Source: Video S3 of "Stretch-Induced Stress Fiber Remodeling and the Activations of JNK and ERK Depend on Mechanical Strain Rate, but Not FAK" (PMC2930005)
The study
The authors grow cells on elastic silicone membranes, stretch the membranes in different patterns (cyclic or single step, in one direction or equally in all in-plane directions) and examine stress fiber organisation, cell area and phosphorylation of JNK, ERK and p38. They compare the experiments with a mathematical model of stress fiber networks.

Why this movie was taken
It is the live-imaging part of the single-step stretch experiments. Human U2OS osteosarcoma cells stably expressing GFP-actin receive one 10% step equibiaxial stretch at t = 0. The only signal (grey/white) is GFP-actin, which localises to stress fibers and also gives some diffuse fluorescence throughout the cytoplasm. Single panel, confocal microscope, 60x water-dipping objective, 37°C. The printed clock runs from -2 min (before the stretch) to 46 min over 26 frames, on average about 2 min apart. Scale bar 20 µm.

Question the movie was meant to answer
What, if anything, happens to the stress fibers and the cells after a single step stretch of the substrate, and over what time?

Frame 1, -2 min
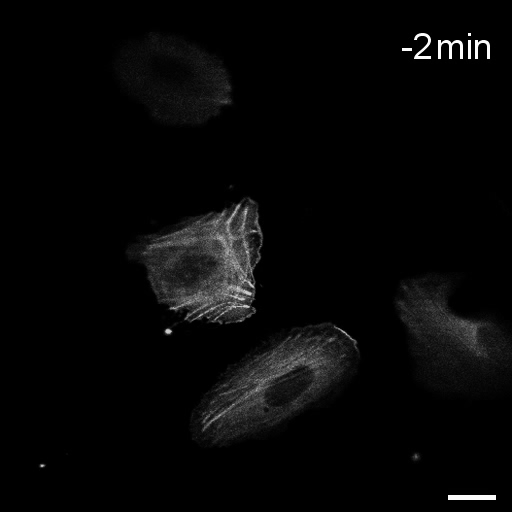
These osteosarcoma cells hold themselves under tension with stress fibers, bundles of actin filaments crosslinked by proteins such as α-actinin and pulled on by myosin II. In adherent cells generally, the bundle ends are anchored at focal adhesions, so the fibers contract almost isometrically against the substrate and settle near a preferred tension while actin and crosslinkers keep exchanging. A 10% equibiaxial step will lengthen the anchored fibers in every in-plane direction at once, leaving no unstrained in-plane direction to turn toward. The fibers could bear the extra load, relax by letting sarcomere-like units slide or lengthen, or break and disassemble; the membrane holds its new size, so any later recovery must come from the cell.

Before stretch, the cells are spread and have organised fibers. The elongated cell carries long, nearly parallel bundles along its axis beside a nucleus that excludes GFP-actin. Its angular neighbour has thick, short bundles ending at one corner, probably at adhesions, plus fibers along its borders and a thin, actin-rich, scalloped margin that suggests local protrusion. Diffuse GFP-actin between the bundles includes unbundled actin. The other two cells show few clear fibers, but low expression or focus could explain that, so the two sharper cells are the better baseline.

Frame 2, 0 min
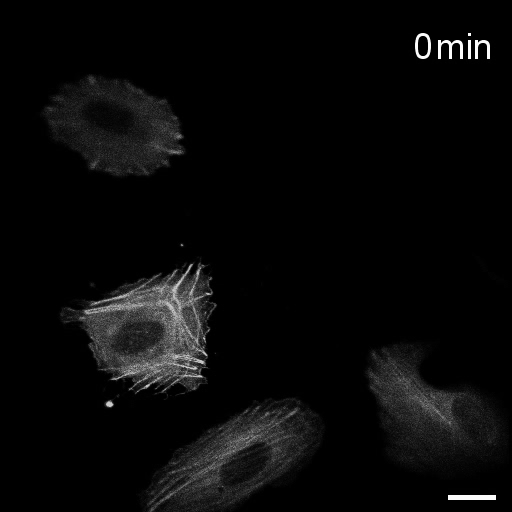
The substrate step has passed into the actin network, and the cells bear it without visible fiber breakage. Debris attached near the angular cell has moved about 10% farther apart, as expected for the imposed strain, and this cell has lengthened along both axes. Its bundles remain anchored, with the same branched arrangement at the corner, so the fibers and adhesions probably stretched together with the membrane. At this speed, elastic extension is more likely than remodelling, and tension should be above its set point.

The protrusive margin behaved differently: the angular cell's smooth edges are now jagged, and beside the lower corner its sheet has drawn back between fiber ends, leaving thin strands. Loosely adherent lamella probably recoiled where it lacked anchorage. The elongated cell also lost its actin-rich edge.

Fibers look crisper, and faint cells now show some bundles, but refocusing after the stretch could explain this, so it is not evidence of new assembly.

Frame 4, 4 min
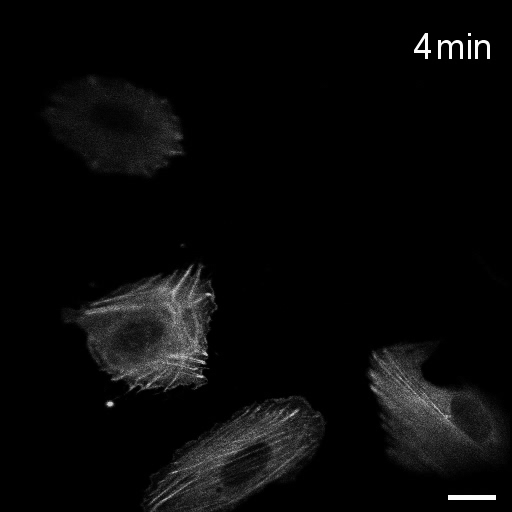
The cells are starting to rebuild their margins within minutes, while the membrane stays stretched: the attached debris has kept its spacing. The elongated cell has regained an actin-rich, ruffled front at its rounded end, visible by 2 min, and is adding a thin scalloped margin along its flank. The angular cell is filling notches between fiber ends near its lower corner and smoothing its side opposite the bundled corners. New branched actin polymerisation, probably Arp2/3-driven, would explain this refilling and implies that the earlier recoil was temporary.

The angular cell's inner bundles are fading gradually, especially the branched set beside the nucleus and its long border fibers, whereas its short edge-anchored bundles persist. Partial disassembly of overloaded fibers is possible, but focus is drifting: the far cell and a debris speck also dim as the right-hand cell sharpens. The elongated cell keeps its bundles in the same direction, so there is no sign of general fiber loss or reorientation.

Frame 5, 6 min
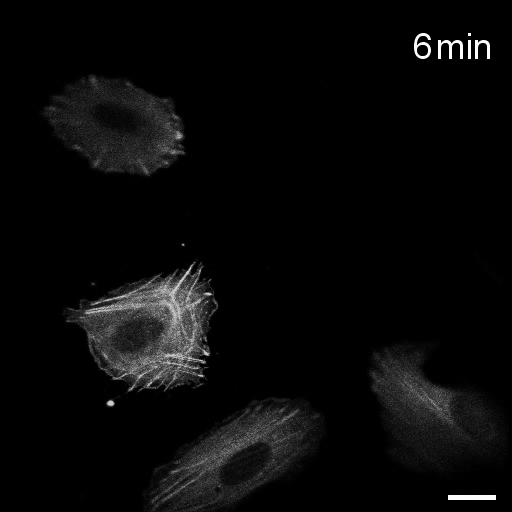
The angular cell has kept its load-bearing bundles through the first six minutes of sustained stretch, but its inner set is already changing shape. The long border fibers and short edge bundles are distinct again with the same ends, so their fading at 4 min was mostly focus. The bundles beside the nucleus, which ran obliquely toward the lower corner just after the step, now bow into arcs, and their average direction has turned by about 15° at comparable sharpness. Uneven pull between neighbouring bundles or slippage at one end could do this. The debris beside this cell and the far cell's peripheral bundle ends sharpen, while the right-hand cell and the rounded end of the elongated cell blur, so the apparent fiber loss there can't be read as biology.

The attached debris keeps its spacing, so the edge-anchored fibers are still held at the stretched length. Any tension relaxation in them would have to come from within the bundles, probably by sarcomere-like units slipping or by actin and crosslinker exchange, which GFP-actin shape alone cannot reveal. The angular cell's outline is nearly unchanged, with thin sheet still spanning its fiber ends, so margin repair continues slowly at most.

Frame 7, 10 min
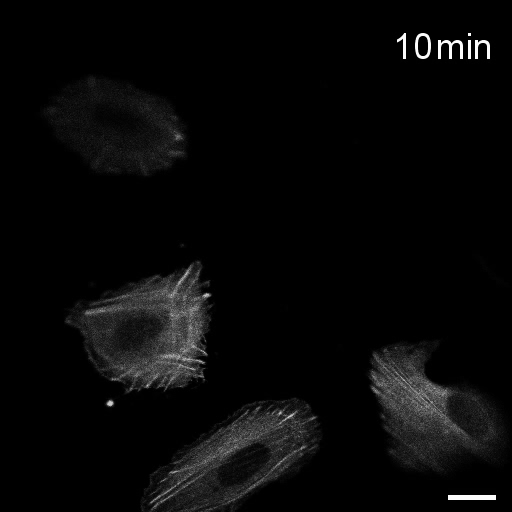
The angular cell keeps its edge-anchored stress fibers 10 min on, but its thin margins now move in opposite directions on its two sides. Between its two bundled corners, the sheet turns ragged by 8 min and has largely disappeared by 10 min, drawing the border back about 3 µm to near the fiber ends. Local retraction is likely, because those fiber ends stay fairly crisp, though defocus could hide a very thin sheet. On the opposite side, below the far-left corner, an actin-rich rim has pushed out about 3 µm, mostly by 8 min. Polymerisation there, against myosin pull and weak adhesion on the other side, would let the cell shift its spread area without much changing it.

Beside the nucleus, the inner bundles continue to bow away from their earlier oblique course and run more nearly parallel to the retreating border, so the interior is being rearranged while the edge fibers hold. The right-hand cell now shows long, straight, paired bundles running past its nucleus, and the elongated cell keeps its axial fibers. Their sharpening while the angular cell and the far cell fade fits a focus shift, so neither assembly nor loss of fibers is established.

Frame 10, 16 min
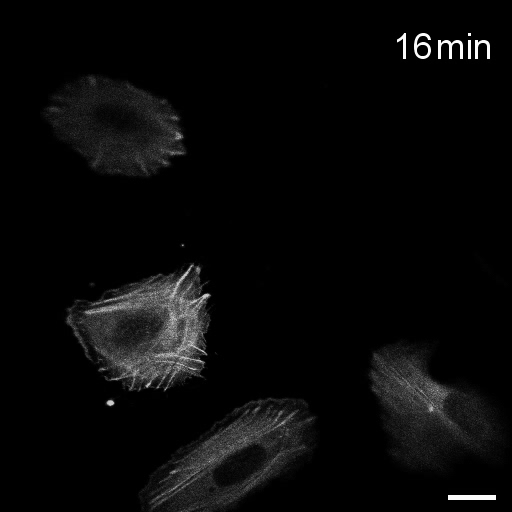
The angular cell is rearranging its interior stress fibers under sustained stretch, while the ends of its main border bundles hold. Just after the step, bundles ran obliquely beside its nucleus; at 16 min they have become steep arcs, turned about 30° overall, and the short bundles along its lower edge stand about 15-20° steeper with their outer ends still at the margin. The frames are about equally sharp, so focus alone is unlikely to explain it. Fibers may be swinging about their anchored ends or being replaced one by one. The attached debris holds its spacing, so the cells have not been relieved by the membrane shrinking back.

The margins stay active. At the angular cell's far-left corner, the pointed tip has broadened into an actin-rich edge that runs down the adjoining side, beyond its earlier border, probably through renewed branched polymerisation. The elongated cell keeps its axial fibers and scalloped flank, but its rounded end has drawn back a few micrometres toward the fiber ends, and the fine fibers that crossed its nucleus at 2-4 min are no longer distinct.

A bright actin spot now sits on the right-hand cell's paired bundles near the nucleus; it could be a local actin accumulation or a mobile patch, and does not show fiber damage. That cell's dimming, while the far and angular cells sharpen, fits focus drift.

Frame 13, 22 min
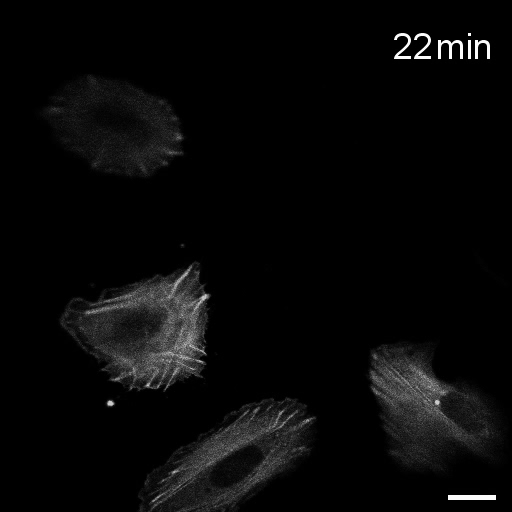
The angular cell protrudes at one corner while its interior fibers take a new course. At its far-left corner, the actin-rich edge has widened into a rounded lobe and advanced about 2 µm in 6 min, while the long border fibers still end in the same place. The debris also stays put, so this is local growth rather than substrate movement, probably sustained branched polymerisation gaining a foothold through new adhesions.

Behind the right corner, straighter diagonal bundles are appearing where arcs lay at 16 min, and the transverse bundles across the lower corner are less dominant. The cell fades overall as the right-hand cell sharpens, so brightness cannot be read as fiber loss, but the directions have changed. The elongated cell's axial bundles keep theirs, so the cells are not turning toward a shared direction.

Nuclei are also shifting. Since 10 min, the elongated cell's has moved about 4 µm away from its rounded end, and the angular cell's about 2-3 µm toward its long border bundles. The actin network probably moves them, but their motors and links are unlabelled.

The right-hand cell's bright spot shifts about 4 µm to the nuclear edge by 18 min and then stays against it. This favours a mobile actin patch or attached particle over a fixed accumulation on the paired bundles.

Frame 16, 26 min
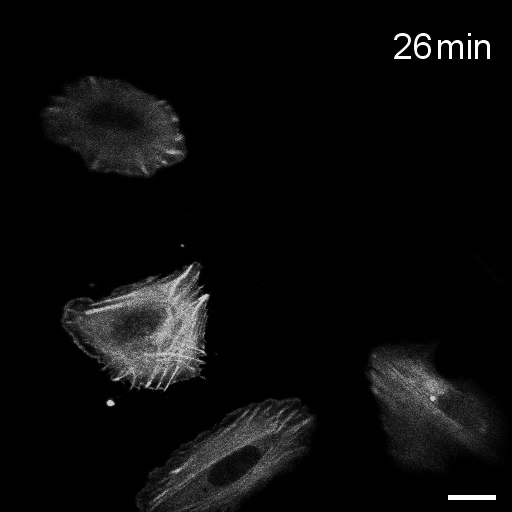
The angular cell now carries straight diagonal bundles from its right corner toward its lower edge, in place of the arcs that passed beside its nucleus. Compared with equally sharp fibers at 6 min, their average direction has turned by nearly 20°, and the lower-edge bundles have steepened by a similar amount; the transverse bundles across the lower corner no longer dominate. The outer ends at the main corners hold, so the cell is probably reorganising fibers between lasting anchors. The elongated cell's axial fibers show no such turn.

Its corner protrusion has stalled: the lobe has rounded up but its tip no longer advances, and the actin-rich edge down the adjoining side stays separated from the cell body by a dim strip, probably very thin sheet. Polymerisation may now be roughly balanced by rearward flow and membrane tension, or new adhesions have not formed farther out.

All four cells brighten together at the last time point, including between fibers. An acquisition change, with some refocusing, explains this better than new bundling.

The right-hand cell's actin spot moves about 2-3 µm from its 22 min position, but in the same direction as the nuclear edge beside it. The spot therefore probably travels with the nucleus or the cytoplasm around it.

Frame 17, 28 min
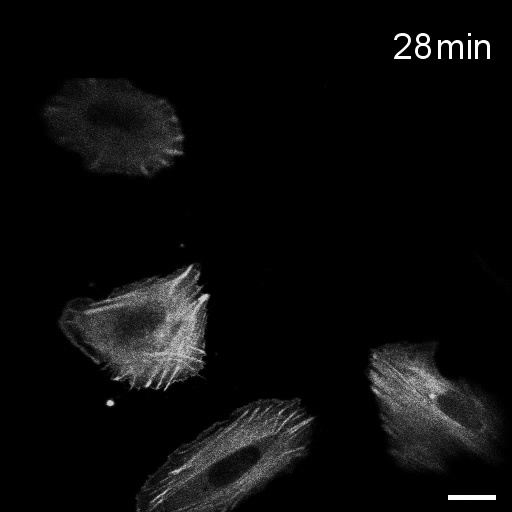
The angular cell's corner is pushing outward again after a pause. Its tip has gained about 1-2 µm in 2 min and has changed from a rounded lobe to a blunter point, while the actin-rich edge down the adjoining side has straightened. The nearby debris and the ends of the long border bundles have not moved, so this is local protrusion, probably a fresh burst of branched polymerisation, with the edge pulled taut between new attachment points.

The diagonal bundles behind it keep their new course over these 2 min. The right-hand cell's paired bundles and the row of short fiber ends along its margin reappear along their earlier directions, as the far cell fades; focus explains this better than assembly. That cell's actin spot stays beside the nucleus. It stands out less mainly because the surrounding actin signal is brighter, so it says little about whether the spot belongs to the bundles.

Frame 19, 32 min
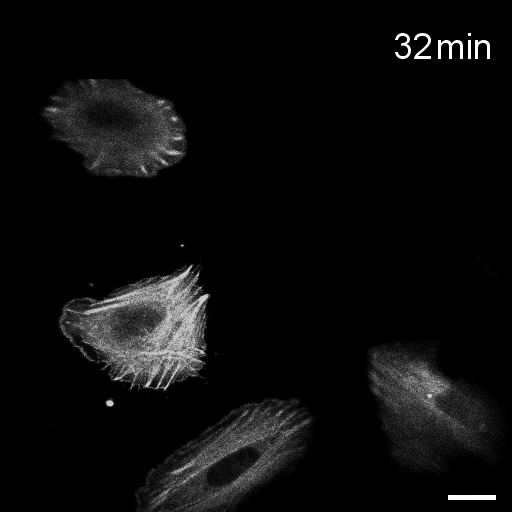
The angular cell's far-left corner has stopped gaining ground and is reshaping. Its tip holds position while the blunt point rounds into a smooth lobe, crossed by thin actin strands running from the body to the edge. The actin-rich edge down the adjoining side, taut at 28 min, turns wavy and bows inward toward its lower end by 32 min. Probably polymerisation still supports the lobe while part of the edge slackens or loses a weak attachment, so extension remains intermittent.

Behind it, the rearranged interior has settled for now: the straight diagonal bundles from the right corner and the steep lower-edge bundles keep the course they had at 28 min, with the same outer ends. This cell and the far cell brighten abruptly after 30 min, just as debris beside them sharpens and the right-hand cell's bundles blur, so a focus step, rather than fiber reinforcement, explains it. The sharper view confirms that the diagonal bundles are real. The right-hand cell's actin spot barely moves and stays at the edge of the nucleus.

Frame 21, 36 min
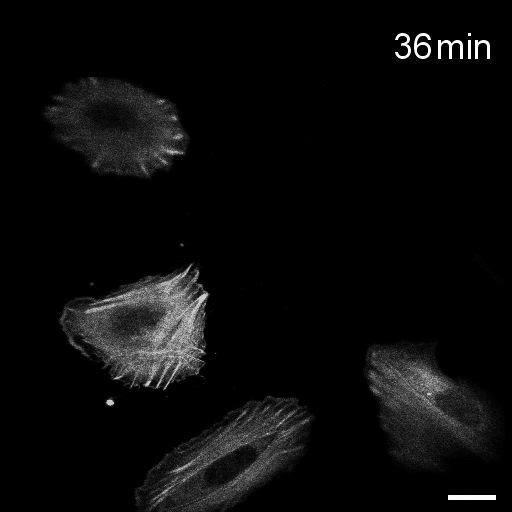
The angular cell's far-left corner remains stalled as a lobe. Its tip holds to within about a micrometre over 4 min, and the actin-rich rim is still wavy, with a narrow dim gap between it and the body. The strands crossing the lobe are less distinct at 36 min while the tip rim looks somewhat thicker. Rearward flow may be folding the rim back, but the focus is changing too, so this is only a guess. Polymerisation is probably matched by retraction here.

The scaffold behind stays anchored, and its diagonal bundles keep their course. They stand out better at 36 min because the diffuse signal between them falls, which does not show bundling. The transverse bundles across the lower corner have become faint beside the steep ones, probably through gradual loss or merging. The far cell fades as the right-hand cell's paired bundles and fiber ends return along their earlier directions, again fitting focus. The actin spot stays by the nucleus, less prominent than at 22 min, so the patch may be dispersing or moving out of the focal plane.

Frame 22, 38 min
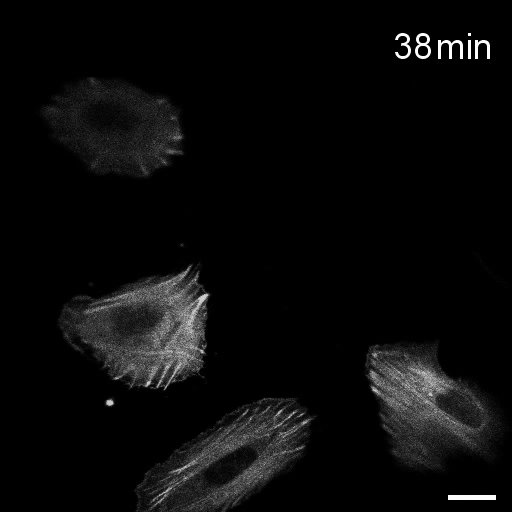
The cells show no clear structural change over these 2 min: their stress fibers remain anchored along the directions they had at 36 min. The angular cell keeps its border bundles, short edge fibers and the thick bundle at its right corner. The finer diagonal bundles behind it merge into the diffuse GFP-actin, while nearby debris and the far cell dim and the right-hand cell's paired bundles and fiber ends sharpen, so a focus shift explains the apparent loss better than disassembly.

The angular cell's far-left lobe holds its tip within about a micrometre, so protrusion and retraction still seem roughly balanced. Its rim is fainter and less distinct, which neither confirms nor rules out the rearward folding I guessed at 36 min.

The elongated cell's axial fibers, crisper near its far end, lie along their earlier paths. Nearly 40 min after the step, tension could have relaxed inside intact bundles, but their shape cannot tell us.

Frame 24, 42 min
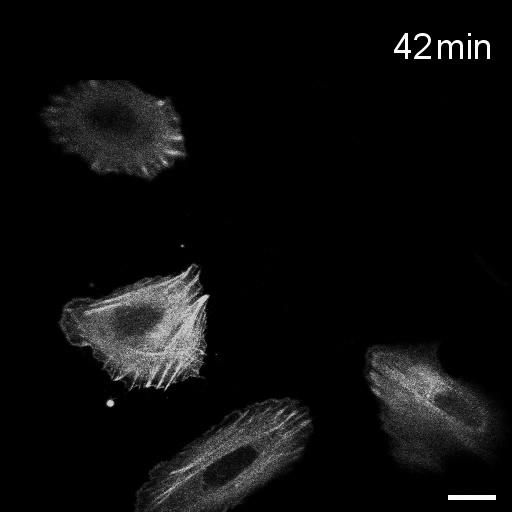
The angular cell is pulling in the weakly held side of its far-left protrusion while keeping the tip. At 38 min, an actin-rich rim ran down the adjoining side with a dim strip behind it; by 40 min it has broken into a shorter lobe and a loop near the body, and by 42 min the gap has closed, leaving a compact lobe with a notch at its base. The edge is lost as this cell comes into sharper focus, so retraction is likely real. Myosin-driven pull or rearward actin flow probably won where adhesions were few. The tip's hold, with strands crossing the lobe, suggests firmer attachment there.

At the upper bundled corner, a thin actin edge now caps the fiber ends, perhaps new sheet, although the sharper focus contributes.

Border, corner and axial bundles keep their anchors and directions. The angular and far cells brighten as the right-hand cell's bundles blur, again focus rather than remodelling.

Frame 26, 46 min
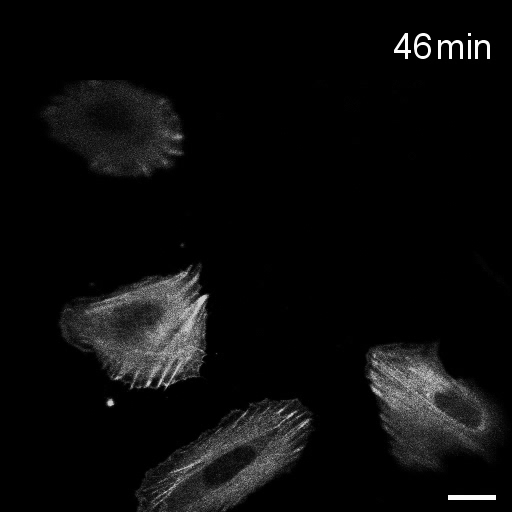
The angular cell pushes its far-left margin out again as soon as it has pulled it in. By 44 min the notch at the lobe's base has filled and a smooth actin rim joins lobe to body, about 2 µm farther out on that side, and the broadened lobe persists at 46 min while its tip holds. Renewed branched polymerisation probably refills the space, so the 42 min retraction was brief. The thin edge capping the upper corner's fiber ends is gone by 44 min, before most of the blurring, so any new sheet there was short-lived.

Over 46 min, the stretched cells have kept dense stress fibers, but not a fixed layout. In the angular cell, oblique and transverse bundles have given way to steep diagonal ones, turned about 40° beside the nucleus and nearly 30° along the lower edge since the step. The elongated cell's axial fibers keep their direction, so no shared realignment appears, as expected if equibiaxial strain offers no favoured direction. Its nucleus and the angular cell's have each shifted about 7 µm inside their cells.

The angular and far cells fade as the right-hand cell sharpens, again focus. Tension may have relaxed inside fibers, but GFP-actin cannot show that, and without an unstretched control neither margin nor fiber remodelling can be credited to stretch.

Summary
The U2OS cells bear load through actomyosin stress fibers, anchored at presumed adhesions, while branched actin probably drives their thin margins. Before stretch (-2 min), the angular and elongated cells already carry organised bundles. By 0 min, attached debris has moved about 10% apart, and it keeps that spacing to within 1% until 46 min. The fibers lengthen without visible breakage, and some of the lamella recoils.

Margins begin recovering within 2-4 min, then advance and retreat. The angular cell loses about 3 µm of sheet between its bundled corners at 8-10 min, while its opposite side advances from 8 min. There the far-left tip extends from 16 min, one side retracts at 40-42 min and it refills by 44 min. Its total area stays within about 3% after the step.

Inside this cell, oblique bundles beside the nucleus bow by 6 min, become steep arcs by 16 min and straight diagonals by 26 min, while transverse bundles fade. Their direction turns about 40° in all. The elongated cell's fibers keep their axis.

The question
The movie answers partly. Stress fibers survive the step and persist for 46 min, with no wholesale loss, shared realignment or marked retraction. In the study's 1 Hz cyclic movie, by contrast, two cells lose about a sixth of their visible area within 5 min. The absence of shared realignment fits equibiaxial strain offering no unstrained in-plane direction; U2OS cells on collagen-coated silicone did not align even after a rapid uniaxial step (PMC3933569). The angular cell nevertheless remodels its interior over tens of minutes, visible in equally sharp frames at 6, 26 and 42 min, so focus alone is unlikely to explain it. A cell in the study's stretch-release movie also turns individual fibers, so this may be ordinary turnover. Tension relaxation and subtle fiber loss remain unresolved: focus drifts, overall brightness steps up at 26 min, and there is no unstretched control. Four cells cannot establish a general response.

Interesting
1. Nuclei shift while debris stays put: about 7 µm in the elongated cell, away from its retreating rounded end, and about 7 µm in the angular cell, toward its long border bundles. Nuclei also shift in the stretch-release movie, so stretch need not be the cause. In migrating fibroblasts, dorsal actin cables move nuclei through the LINC complex (PMC8043254). Displacement is fairly certain, its cause is not. Track nuclei in stretched and unstretched cells, with myosin or LINC-complex inhibition.

2. The angular cell's oblique and transverse bundles give way to straight diagonal ones after its right margin retreats. Fibers may merge, swing about fixed ends or be replaced. I am confident of rearrangement, but not of its route. Photobleach-marked fibers, α-actinin and paxillin labels, and z-stacks could distinguish these; laser severing would test tension.

3. The angular cell gains area at its far-left side as it loses sheet on the opposite side, so it redistributes its spread area rather than shrinking. In mammary cells, increasing equibiaxial strain stabilised focal adhesions (PMC6023913), which could explain why bundle ends hold while unanchored sheet moves. The exchange is clear, the mechanism is a guess. Image paxillin alongside actin, inhibit Arp2/3, and compare activity before stretch.

